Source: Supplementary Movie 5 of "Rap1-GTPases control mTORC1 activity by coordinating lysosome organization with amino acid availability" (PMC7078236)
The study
The authors work with cultured human cells and ask how the small GTPases Rap1A and Rap1B, amino acid supply, lysosomes and the growth-controlling kinase complex mTORC1 relate to one another. They deplete Rap1 with siRNA, remove amino acids from the medium, and image lysosomes.

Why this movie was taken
It is one of a set of three. This one shows U2OS cells given control (non-targeting) siRNA and starved of all amino acids for 6.5 h. The companions are control siRNA cells without the stated starvation (Movie 4) and Rap1A+B siRNA cells starved for 6.5 h (Movie 6). The cells stably express LAMP1-mCherry, which marks lysosomes (red); there is no marker for the nucleus or cell outline. Single panel, live confocal imaging of a single plane at 37 °C and 5% CO2. The printed clock gives seconds from the first frame, not starvation time, and runs from 0 to 239 s over 240 frames, about 1 s apart. Scale bar 10 µm, first frame only.

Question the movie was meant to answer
After prolonged amino acid starvation, where are the marked lysosomes in the cell, what do they look like, and how do they move over about 4 min?

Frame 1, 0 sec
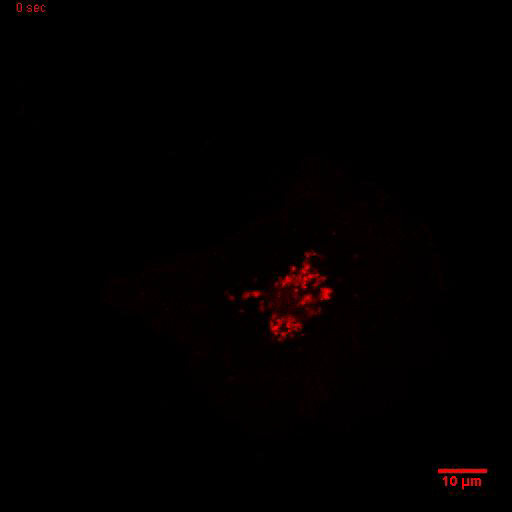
Lysosomes are the cell's degradative and nutrient-sensing organelles, and here LAMP1-mCherry, a lysosomal membrane protein, marks them in one U2OS cell. Other work shows that amino acids act through Rag GTPases to bring mTORC1 to the lysosomal surface, where it promotes growth. Without amino acids, mTORC1 activity falls, autophagy rises and lysosomes digest cell material to recover nutrients. Kinesins carry lysosomes outward along microtubules and dynein carries them inward; in many cells starvation shifts the balance inward, favouring fusion with autophagosomes. Rap1 is intact in this control cell, so the movie shows the starvation response against which Rap1 loss can be judged.

After 6.5 h of starvation, the lysosomes are strongly gathered. Nearly all the LAMP1 signal lies in one patch roughly 12 by 18 µm, while the faint haze that probably outlines the cell spreads several times wider and holds almost no bright lysosomes. Within the patch, lysosomes are packed into clumps around a dimmer centre, with a few short, elongated groups to one side. The patch is probably juxtanuclear, near the microtubule-organising centre, but neither is marked. Crowded neighbours cannot be told from fused or enlarged lysosomes, and one frame cannot show whether starvation caused the clustering or how the lysosomes move.

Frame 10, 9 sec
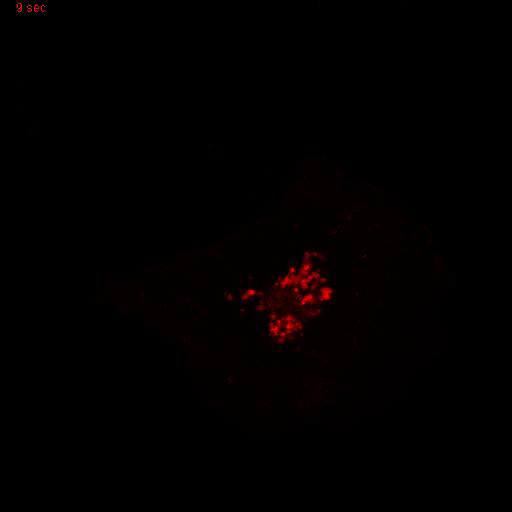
The starved cell holds its lysosomes in place on this timescale: they shift locally, but none of the bright ones leaves the cluster or travels in from the periphery. The large clumps keep their positions and outlines over 9 s. Motor-driven lysosomes in other cells often run at several tenths of a micrometre per second or faster, enough to cover several micrometres here, so most of these are probably tethered, crowded or caught between opposing motors.

The looser lysosomes beside the cluster are the most mobile. Their elongated group, about 4 µm long at the start, progressively tilts and shortens to under 3 µm, leaving one brighter end. Members probably slid together or partly left the focal plane; fusion or tubule retraction could look similar. Within the clumps, bright points also rearrange by less than about a micrometre, suggesting jostling rather than complete immobility. Nine seconds is too short to exclude occasional long runs.

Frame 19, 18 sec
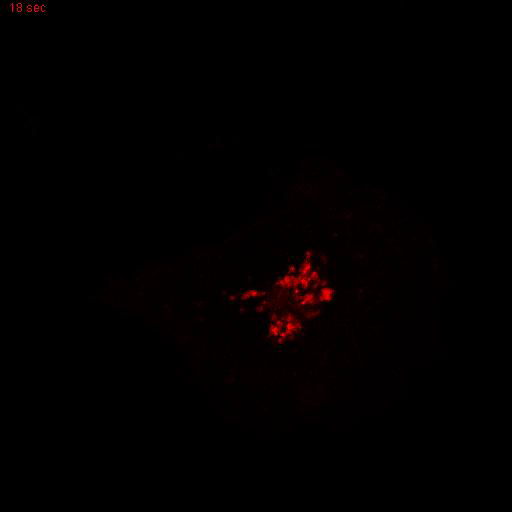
The starved cell keeps its bright lysosomes clustered, but a faint one beyond the loose edge runs toward them, so inward transport still works after hours without amino acids. It covers about 4.5 µm between 11 and 15 s, fast enough to favour a motor, probably dynein, and then stops roughly 6 µm short of the nearest bright lysosome. No bright lysosome makes a comparable run.

The elongated group beside the cluster lengthens back from about 3 µm to 4.5 µm, mostly between 12 and 15 s, as its inner end extends toward the cluster and meets a faint neighbour. This reversal weakens my suggestion of fusion; lysosomes sliding along a shared track, or a tubule extending and retracting, fit better, though a member re-entering the focal plane could look the same.

At the cluster's far tip, LAMP1-positive membrane that curved around a dark space loses its arch over several seconds, leaving one bright point and a faint one opposite. The arch was probably several small lysosomes separating or leaving focus. One enlarged lysosome changing shape is possible, but its dark interior alone cannot establish that.

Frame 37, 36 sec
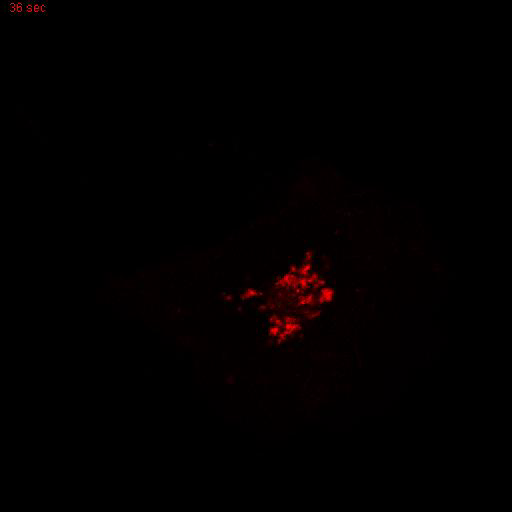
The starved cell still keeps its bright lysosomes gathered, while the faint one that had run inward now runs back out, so both directions of transport remain available. It waits in place until about 32 s, then moves away by roughly 4 µm in about 3 s. That speed favours a motor, and a reversal after a long pause fits one lysosome carrying both kinesin and dynein, as known from other cells.

Within the cluster, lysosomes only exchange places. The compact clump at one flank barely moves, which fits tethering or tight packing. The clump on the opposite side of the dimmer centre reorganises more: its separate bright points, arranged around a small dim gap, become a brighter mass on one side and a broad band on the other. Each shift is only about a micrometre, so lysosomes probably slid past one another or changed depth; fusion is possible but cannot be shown by merging signals alone.

Beside the cluster, the elongated group contracts slightly into a wedge, while the small lysosome beyond it drifts outward by roughly half a micrometre. Another faint spot, far below the cluster, stays put.

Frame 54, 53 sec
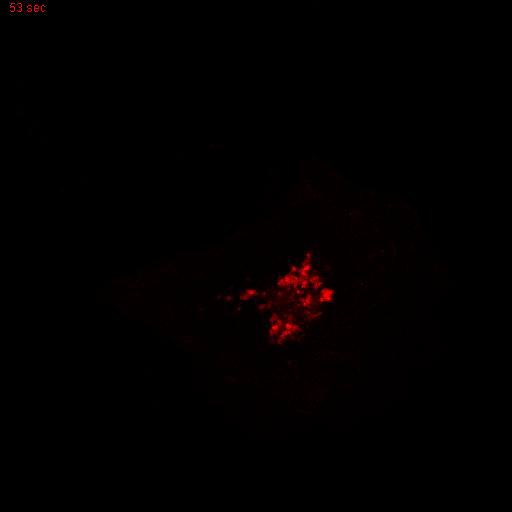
The starved cell still confines its bright lysosomes, now through nearly a minute, while another faint one travels outside. Beyond the cluster's upper tip, it moves outward by about 4 µm between 38 and 43 s, then stops; the speed and direction suit a short kinesin run, although its track is faint.

Inside the cluster, the compact flank clump again stays put. In the clump across the dimmer centre, the broad band progressively opens into two groups with a dark gap between them. This partly reverses the earlier merging, so that step was more likely lysosomes packing together or overlapping in depth than stable fusion. Lysosomes near the compact clump also regroup, shifting by about a micrometre.

At the loose edge, the elongated group remains in place but resolves into a brighter inner part and a dimmer outer part. Beyond it, a faint companion separates from the small lysosome and moves outward by a little over half a micrometre, which could be brief motor steps, tubule extension or drift. The stationary faint spot far below the cluster dims without approaching, probably through focus loss or bleaching.

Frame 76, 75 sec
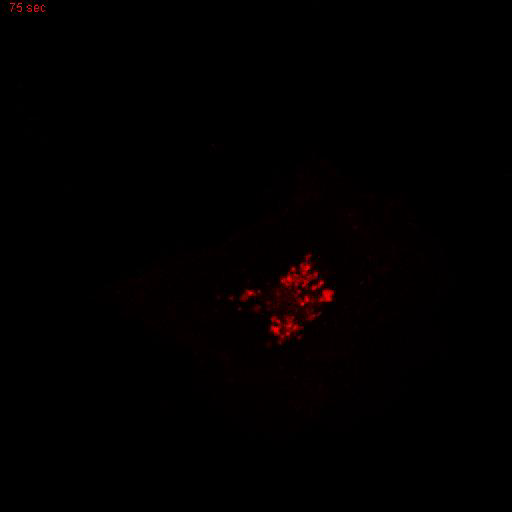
The starved cell keeps its cluster gathered through 75 s, while a faint lysosome runs in toward its loose edge. It covers about 5 µm between 53 and 61 s, most of it in the first few seconds, then waits some 4 µm short of the elongated group. It is probably the faint one that ran in and out earlier, so the same lysosome may be shuttling, with dynein driving this leg.

Inside the cluster, packing loosens locally. Across the upper cluster, continuous LAMP1 patches progressively resolve into separate points with dark gaps, especially beside the compact flank clump, which itself stays put. Neighbours there are probably sliding apart while still confined, although a slight focus change could also sharpen them.

In the clump across the dimmer centre, one of the two groups first gathers into a bright mass, then LAMP1 membrane outlines a dark space roughly half a micrometre wide. An enlarged lysosome seen in section would look like this, but so would several small ones around a gap. At the loose edge, the faint companion that had moved outward holds its position, and a dim lysosome nearer the cluster shifts outward by about a micrometre.

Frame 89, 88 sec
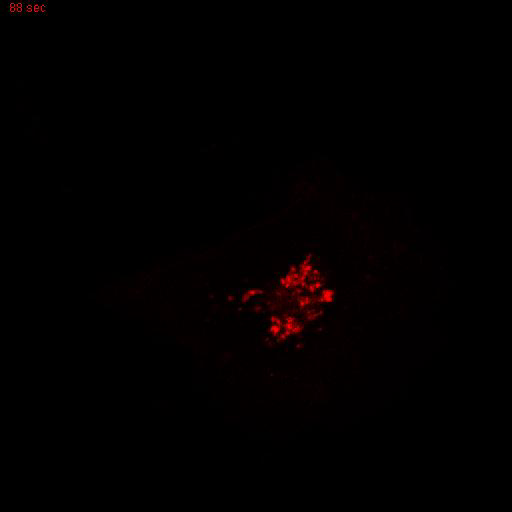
The starved cell still holds its main cluster, but it now loses a small lysosome from the edge. A lysosome at the outer corner of the lower clump steps away by about 1.5 µm between 77 and 80 s and then stands alone, holding its new place. A short kinesin run ending in tethering would fit, although a change in depth could help it stand out. At about 85–88 s another small lysosome appears just outside the lower edge, first as a smear and then as a steady spot; it probably also moved out, but its origin is not resolved.

The elongated group beside the cluster progressively stretches inward and bends from a wedge into a smooth, tapered arc about 4 µm long. That continuous curve makes a lysosomal tubule more plausible than before, though small lysosomes lined up on a bent microtubule could look the same. In other cells, tubules regenerate lysosomes late in starvation [PMC6697732]; nothing here shows one being released.

The faint outer companion moves outward again, by roughly a micrometre. In the lower clump, the dark space changes outline and is flanked by separate points, which favours small lysosomes around a gap. The compact flank clump stays put.

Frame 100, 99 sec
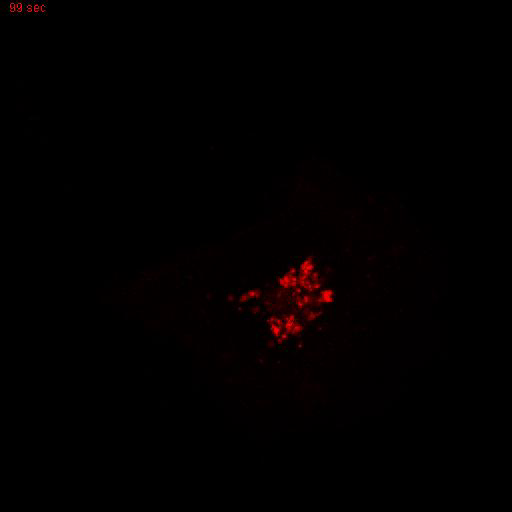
The starved cell releases another small lysosome from its cluster, so confinement of these organelles is not permanent. At the outer edge of the lower clump, LAMP1 signal stretches into a thin streak at 91 s, and a second later a separate spot lies beyond its end. The spot is about 3.5 µm from the edge by 93 s, then slows and shifts outward by less than a micrometre. A kinesin-driven run would fit. The streak could be motion smear of a departing lysosome or a short tubule that pinched off; a dim lysosome remains at the edge, which suits either. The one that stepped away earlier holds its place.

Beside the cluster, the smooth arc loses its inward taper within a few seconds and straightens into two or three beads over nearly the same length. This weakens my tubule reading: small lysosomes lined up on a common track fit more simply, although a tubule beading before fission could look similar.

In the upper cluster, lysosomes gather into two masses with a clearer gap between them, and the thin outer tip thickens as it draws in slightly, probably through local sliding or depth changes. The lower clump also reshuffles, while the compact flank clump stays put.

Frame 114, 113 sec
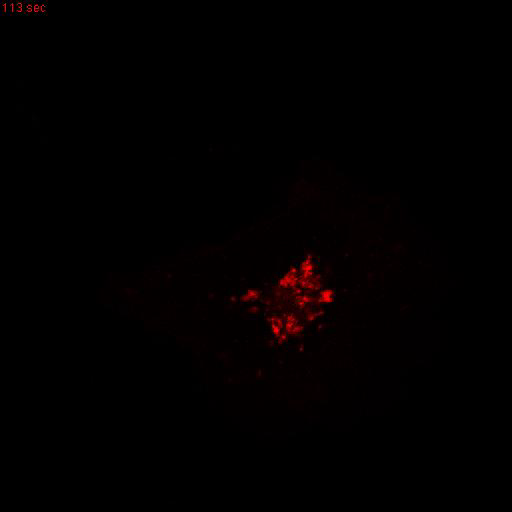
The starved cell keeps its main cluster, while the small lysosome that left the lower clump travels farther out. It moves away by about 2.6 µm in 14 s, in steps near 104 s and again from about 109 s, with pauses between them. This persistent direction makes interrupted kinesin-driven transport more plausible than random jostling. Prolonged starvation therefore probably favours clustering without abolishing outward movement.

The brighter lysosome that had stepped out earlier creeps outward by only about half a micrometre and stays near the edge. Beside the cluster, the beaded row gathers at its inner end, leaving a dim outer tail, with no piece visibly released.

In the lower clump, LAMP1 membrane more continuously outlines an elongated dark space, and the outline lasts several seconds. An enlarged lysosome thus remains possible, though tightly packed small ones still fit. The compact flank clump stays put.

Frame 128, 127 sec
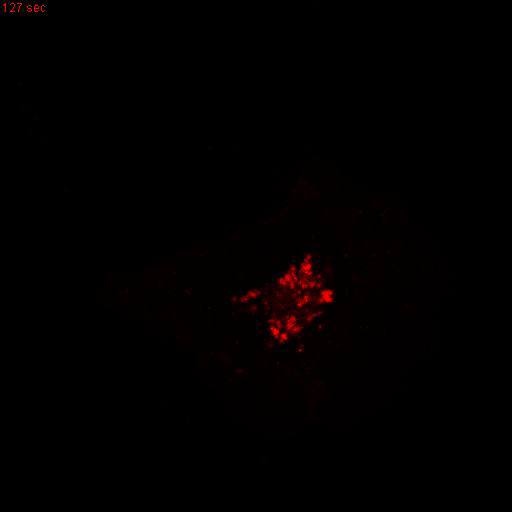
The starved cell keeps its main cluster in place, while two faint lysosomes outside it make quick runs, again showing that motor transport is available. The one that left the lower clump shifts about 4 µm, mostly sideways around the cluster rather than away from it. It covers over 2 µm of this in about 3 s (115–118 s), then slows, turns slightly and stops. That burst is fast enough to favour motor-driven transport, perhaps along a microtubule running obliquely to the cluster.

Beside the cluster, the faint outer companion also travels outward by roughly 4.5 µm, fastest between about 119 and 123 s. The bright lysosomes stay behind, probably tethered or crowded.

In the lower clump, the LAMP1 outline around the dark space breaks up into separate bright points, which again favours packed small lysosomes over one enlarged organelle, although a depth change could contribute. The beaded row lengthens again without visibly releasing a piece.

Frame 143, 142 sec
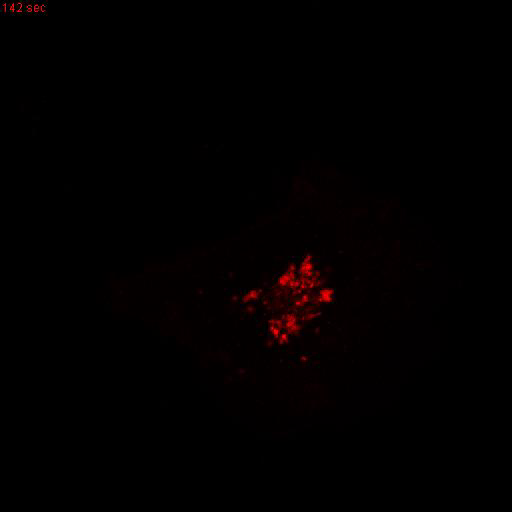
The starved cell keeps its main cluster fixed, while two lysosomes outside it move in opposite directions, so both outward and inward transport remain available. The brighter lysosome that had waited just below the cluster now sets off outward and covers about 2.5 µm, over half of it in the first few seconds, then advances in small steps with pauses. This fits interrupted kinesin-driven transport. The fainter lysosome that had run sideways stays parked throughout.

On the opposite flank, the faint companion beyond the beaded row turns back. It comes in by about 2 µm within roughly 5 s, then holds its place, well short of the cluster. Dynein is the likely motor, and the reversal fits a lysosome carrying both motors, as lysosomes do in other cells.

The beaded row shortens into a wedge, leaving a small spot at its outer end. Another faint lysosome, probably one that had sat beside the row, moves outward by about 2 µm in the first half of the interval and then lingers. Inside the cluster, lysosomes reshuffle only locally.

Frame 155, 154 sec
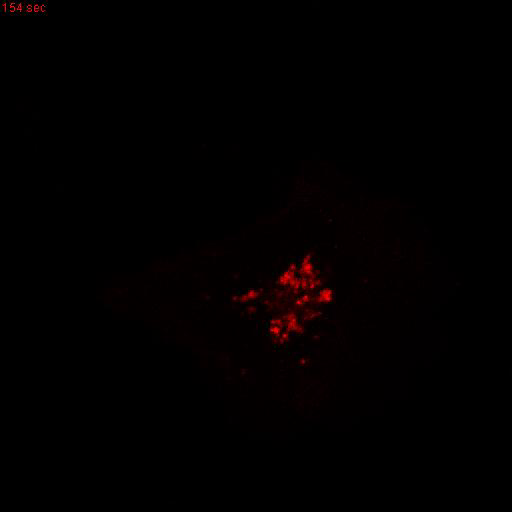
The starved cell continues to hold its main cluster in place, and the lysosomes outside it move only in short, interrupted steps. Below the cluster, the lysosome that had been travelling outward slows, adding only about 0.6 µm. Closer to the cluster edge, a fainter one drifts outward by roughly 1.5 µm. On the opposite flank, a faint lysosome well beyond the beaded row comes in by about the same distance, mostly in the first few seconds, then stays put. Opposing motors with frequent pauses would explain this mixture, though such small steps could also be drift or changes in depth.

The wedge beside the cluster narrows and extends outward again until it nearly meets the faint spot at its outer end, which has hardly moved. This fits separate lysosomes respacing along one line, although a thin tubule is not excluded.

In the lower clump, the bright points gather around a small dark gap while the outermost ones dim, another local reshuffle with no visible departure.

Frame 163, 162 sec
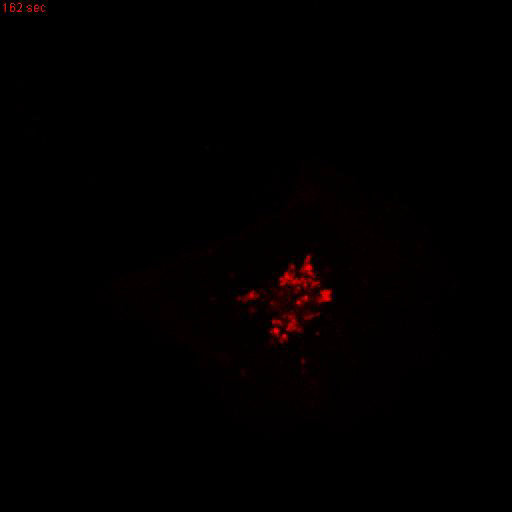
The starved cell keeps its lysosomes clustered, and the ones outside that had been travelling mostly pause or edge back inward. Below the cluster, the lysosome that had been moving outward is now stalled, probably because it is tethered or its motors have disengaged. At the end it dims and gains a faint outward extension about 2 µm long. This could be a thin tubule, a second small lysosome on the same track or smear during movement; its late appearance leaves these unresolved.

Nearer the cluster edge, the lysosome that had drifted outward comes back by under a micrometre. On the opposite flank, the faint lysosome beyond the beaded row moves inward again by about 1 µm. Slow dynein-driven steps would fit, though drift could cover such distances.

The beaded row shortens as its outer spot draws in and dims, again favouring respacing along one line. In the upper cluster, separate points merge into a more continuous band, while the lower clump becomes fewer, more distinct points: local repacking, with no visible departure.

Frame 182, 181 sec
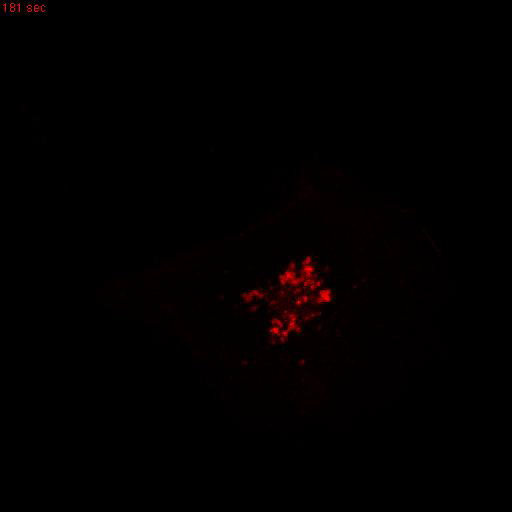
The starved cell still holds its main cluster in place, while faint lysosomes outside it step inward, so dynein-driven movement probably remains available. The one that left the lower clump and then parked far out starts back. It moves in during the first half of the interval, slips about 1.5 µm sideways and out, and comes in again, for a net gain of nearly 2 µm. Beyond the beaded row, the faint companion waits most of the time before moving in by about 1.5 µm in the last few seconds. Neither reaches the cluster.

Below the cluster, the brighter stalled lysosome hardly moves, but its faint extension comes away as a separate dim spot within a few seconds. That spot shifts outward by about 2 µm over the next 10 s and fades. A second small lysosome moving off fits, and a piece of membrane pinched from the stalled one is possible; it is too dim to decide.

The beaded row draws in its outer end and reaches inward as two bright groups. The upper and lower clumps open into separate points around dark gaps, again local repacking with no visible departure. The compact flank clump stays put.

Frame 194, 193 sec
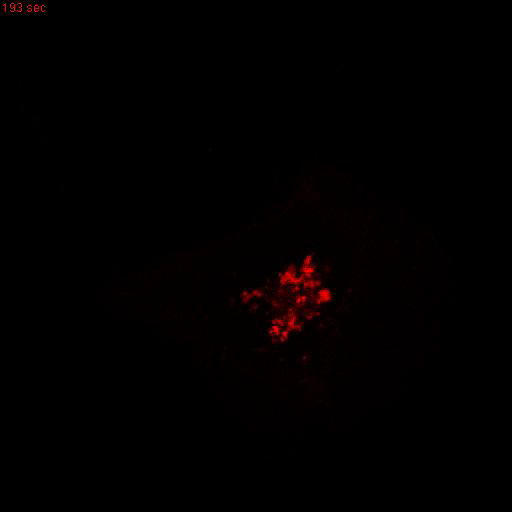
The starved cell keeps drawing faint outlying lysosomes inward while its main cluster holds, so dynein-driven movement probably still operates. The one that had left the lower clump comes back toward it, covering about 3 µm in the first 6 s. It then dims but remains just visible, creeping to within roughly 2 to 3 µm of the clump, so no arrival or fusion can be shown yet. Beyond the beaded row, the faint companion also comes in by about 2 µm and ends close to the row's outer end. Below the cluster, the long-stalled brighter lysosome waits for most of the interval, then steps back inward by just under 1 µm in the last few seconds. A reversal after a pause fits opposing motors, though so small a step could partly be drift or a depth change.

The beaded row loses its continuous inner connection and becomes two groups around a gap, again favouring separate lysosomes over a tubule. In the upper cluster, the outer tip fills into a continuous band, while the lower clump reshuffles into tighter points. The compact flank clump stays put.

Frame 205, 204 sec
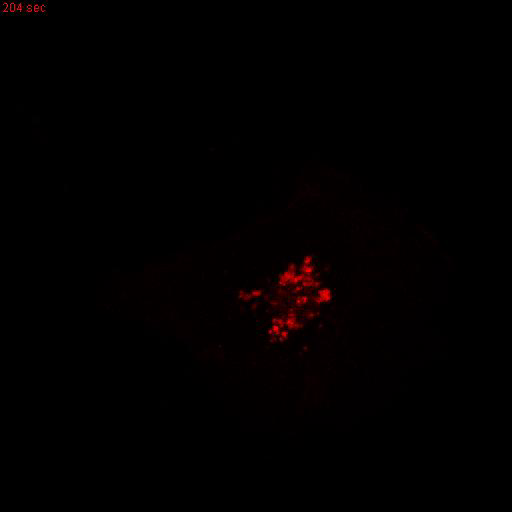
The starved cell now takes back the lysosome it had released: the faint one returns to the edge of the lower clump it left. It covers the last 2 µm or so by about 199 s and then cannot be separated from the dim lysosome there, so it has docked, overlapped or fused. Below the cluster, the brighter lysosome stays almost in place for most of the interval, briefly elongating sideways, then moves about 2 µm toward the cluster, nearly all within the last 2 s or so. That speed favours a dynein-type run over drift. It remains outside the cluster, and a fainter trace behind it could be motion smear, a tail or another lysosome.

Beyond the beaded row, the faint companion reaches the row's outer end at about 200 s and can no longer be told apart. The row's two groups spread slightly outward and nearly rejoin, again fitting separate lysosomes respacing along one line. The lower clump resolves into distinct points around small gaps, and the upper tip's band splits into two, so both earlier bands were probably close packing rather than fusion. The compact flank clump stays put.

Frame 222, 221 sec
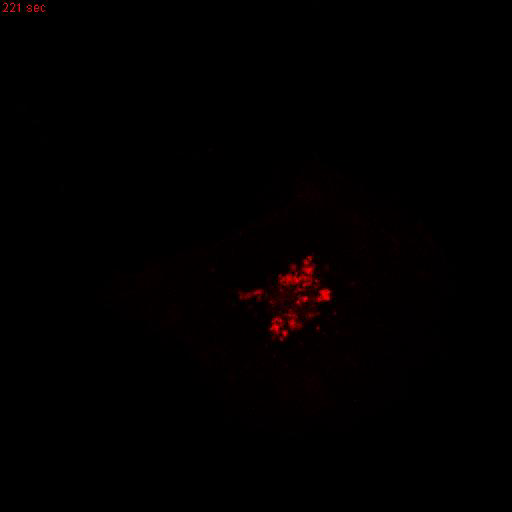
The starved cell keeps moving lysosomes along the lower edge of its cluster, so motor transport here persists beyond a single burst. The brighter lysosome advances about 2 µm in the first 3 s, nearly stalls, then creeps on, for a total of about 4.5 µm. A fainter one nearer the edge runs about 4 µm up the flank, nearly all between 205 and 210 s, then holds its place. The brighter one ends almost where the other had waited, which suggests a shared microtubule route. The trace it left behind stays put for several seconds as a separate faint spot, so it was probably another small lysosome.

Outward transport continues too. Near the compact flank clump, a faint lysosome moves away by about 3.5 µm between 214 and 217 s, then stops. Beyond the beaded row, another runs outward by about 3 µm in the last several seconds. Both probably used kinesin.

The beaded row closes its gap into a continuous band, so a connected tubule cannot be excluded even though its repeated separation favours distinct lysosomes. The lower clump again outlines a small gap, while the compact flank clump stays put.

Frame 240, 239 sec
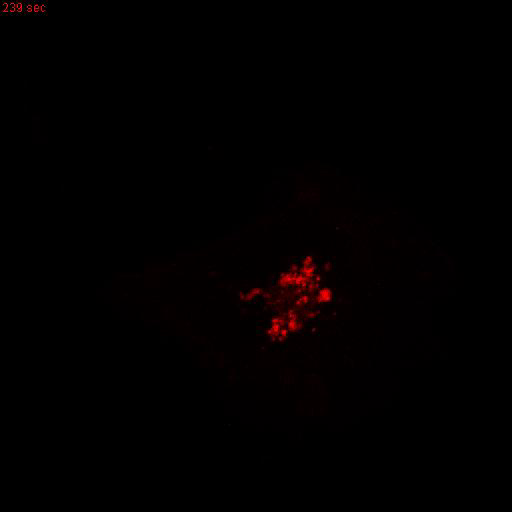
The starved cell ends the 4 min with its lysosomes still gathered and a few faint ones still shuttling. The one that had moved out from the compact flank clump waits until about 224 s, then returns by about 4 µm within 8 s and stops beside it, probably drawn by dynein. Beyond the beaded row, another faint one finishes its outward run by about 226 s, pauses, then comes back by about 2 µm. The two that had run along the lower edge are almost at rest: one stays put while the other creeps back by about a micrometre. No fusion is visible.

Beside the cluster, the beaded row becomes a smooth, wavy band about 4 to 5 µm long, and within about 10 s a dim tail extends from it toward the cluster. Because the bend persists, a flexible tubule is again plausible, although lysosomes lined up on a curved microtubule still fit. The lower clump's ring breaks into separate points, again favouring packed small lysosomes.

Overall, this starved control cell confines most lysosomes while a few dim ones make short, interrupted runs both ways. Whether starvation caused the clustering, and how Rap1 affects it, requires the companion movies and more cells.

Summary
Lysosomes digest cell material and sense nutrients, and motors set their position: kinesins move them outward, dynein inward. After 6.5 h without amino acids, this control cell keeps nearly all its LAMP1-mCherry-marked lysosomes in one patch of about 12 by 18 µm from 0 to 239 s. The cluster is stable as a whole but restless inside. The compact flank clump barely moves, while neighbours elsewhere shift by about a micrometre, repeatedly merging and separating (36–53 s, 181–239 s), which favours close packing over fusion. A few small, dim lysosomes still run, at about 1 µm per s in bursts, from early on (inward at 11–15 s, outward at 33–36 s). Some leave the cluster edge and return. One leaves the lower clump (89–93 s), runs sideways (115–118 s), parks, and is back at that clump by about 199 s. A brighter one steps off (77–80 s), runs out (127–142 s), stalls, and comes back to rest along the edge (202–221 s). These round trips suggest that both motor types remain usable, while most lysosomes are probably held by tethering, crowding or opposing motors.

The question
For this cell, location is clear: one dense cluster holds at least 98% of the bright signal within 10 µm of its centre, with a few dim outliers. The cluster is probably juxtanuclear, but no nucleus or cell outline is marked. The lysosomes look like packed clumps, separate points and one elongated group; crowding and the single focal plane leave size, fusion and tubules unresolved. Most move by only about a micrometre, while outliers make interrupted runs of 2 to 5 µm both ways. The companion movies give context. The control cell of Movie 4, without the stated starvation, spreads its lysosomes widely, with about 40% of bright signal within 10 µm of its centre. Movie 1 shows control cells gathering them between 10 and 217 min of starvation, so starvation probably caused the clustering here. The Rap1A+B-depleted starved cell of Movie 6 keeps them spread (about 27%), which fits a need for Rap1. These are single cells, so they suggest rather than prove it.

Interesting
First, small lysosomes leave and rejoin the edge while the compact flank clump holds. Retention may be reversible and differ between lysosomes through tethers or motor adaptors. In other cells, starvation promotes contacts with Rab34-positive perinuclear membranes that restrict lysosome motility, while lysosomes outside that region make longer runs [PMC4893818]. I am fairly sure of the difference, not of its cause; faint spots could be late endosomes. Track single organelles in 3D, with acidity dyes and adaptor depletion.

Second, the elongated group beside the cluster alternates between beads (99 s) and a smooth, wavy band (239 s), and a thin streak precedes one departure (91 s). These could be lysosomal tubules, perhaps linked to lysosome reformation, or lysosomes moving on microtubules. I am unsure; super-resolution imaging with a microtubule label, or photobleaching one end, would test membrane continuity.

Third, lysosomes surround a dimmer centre with diffuse LAMP1 signal throughout. This could be the centrosome–Golgi region, with newly made LAMP1 in the Golgi, or lysosomes out of focus. This is a guess; Golgi and centrosome markers with z-stacks would decide.

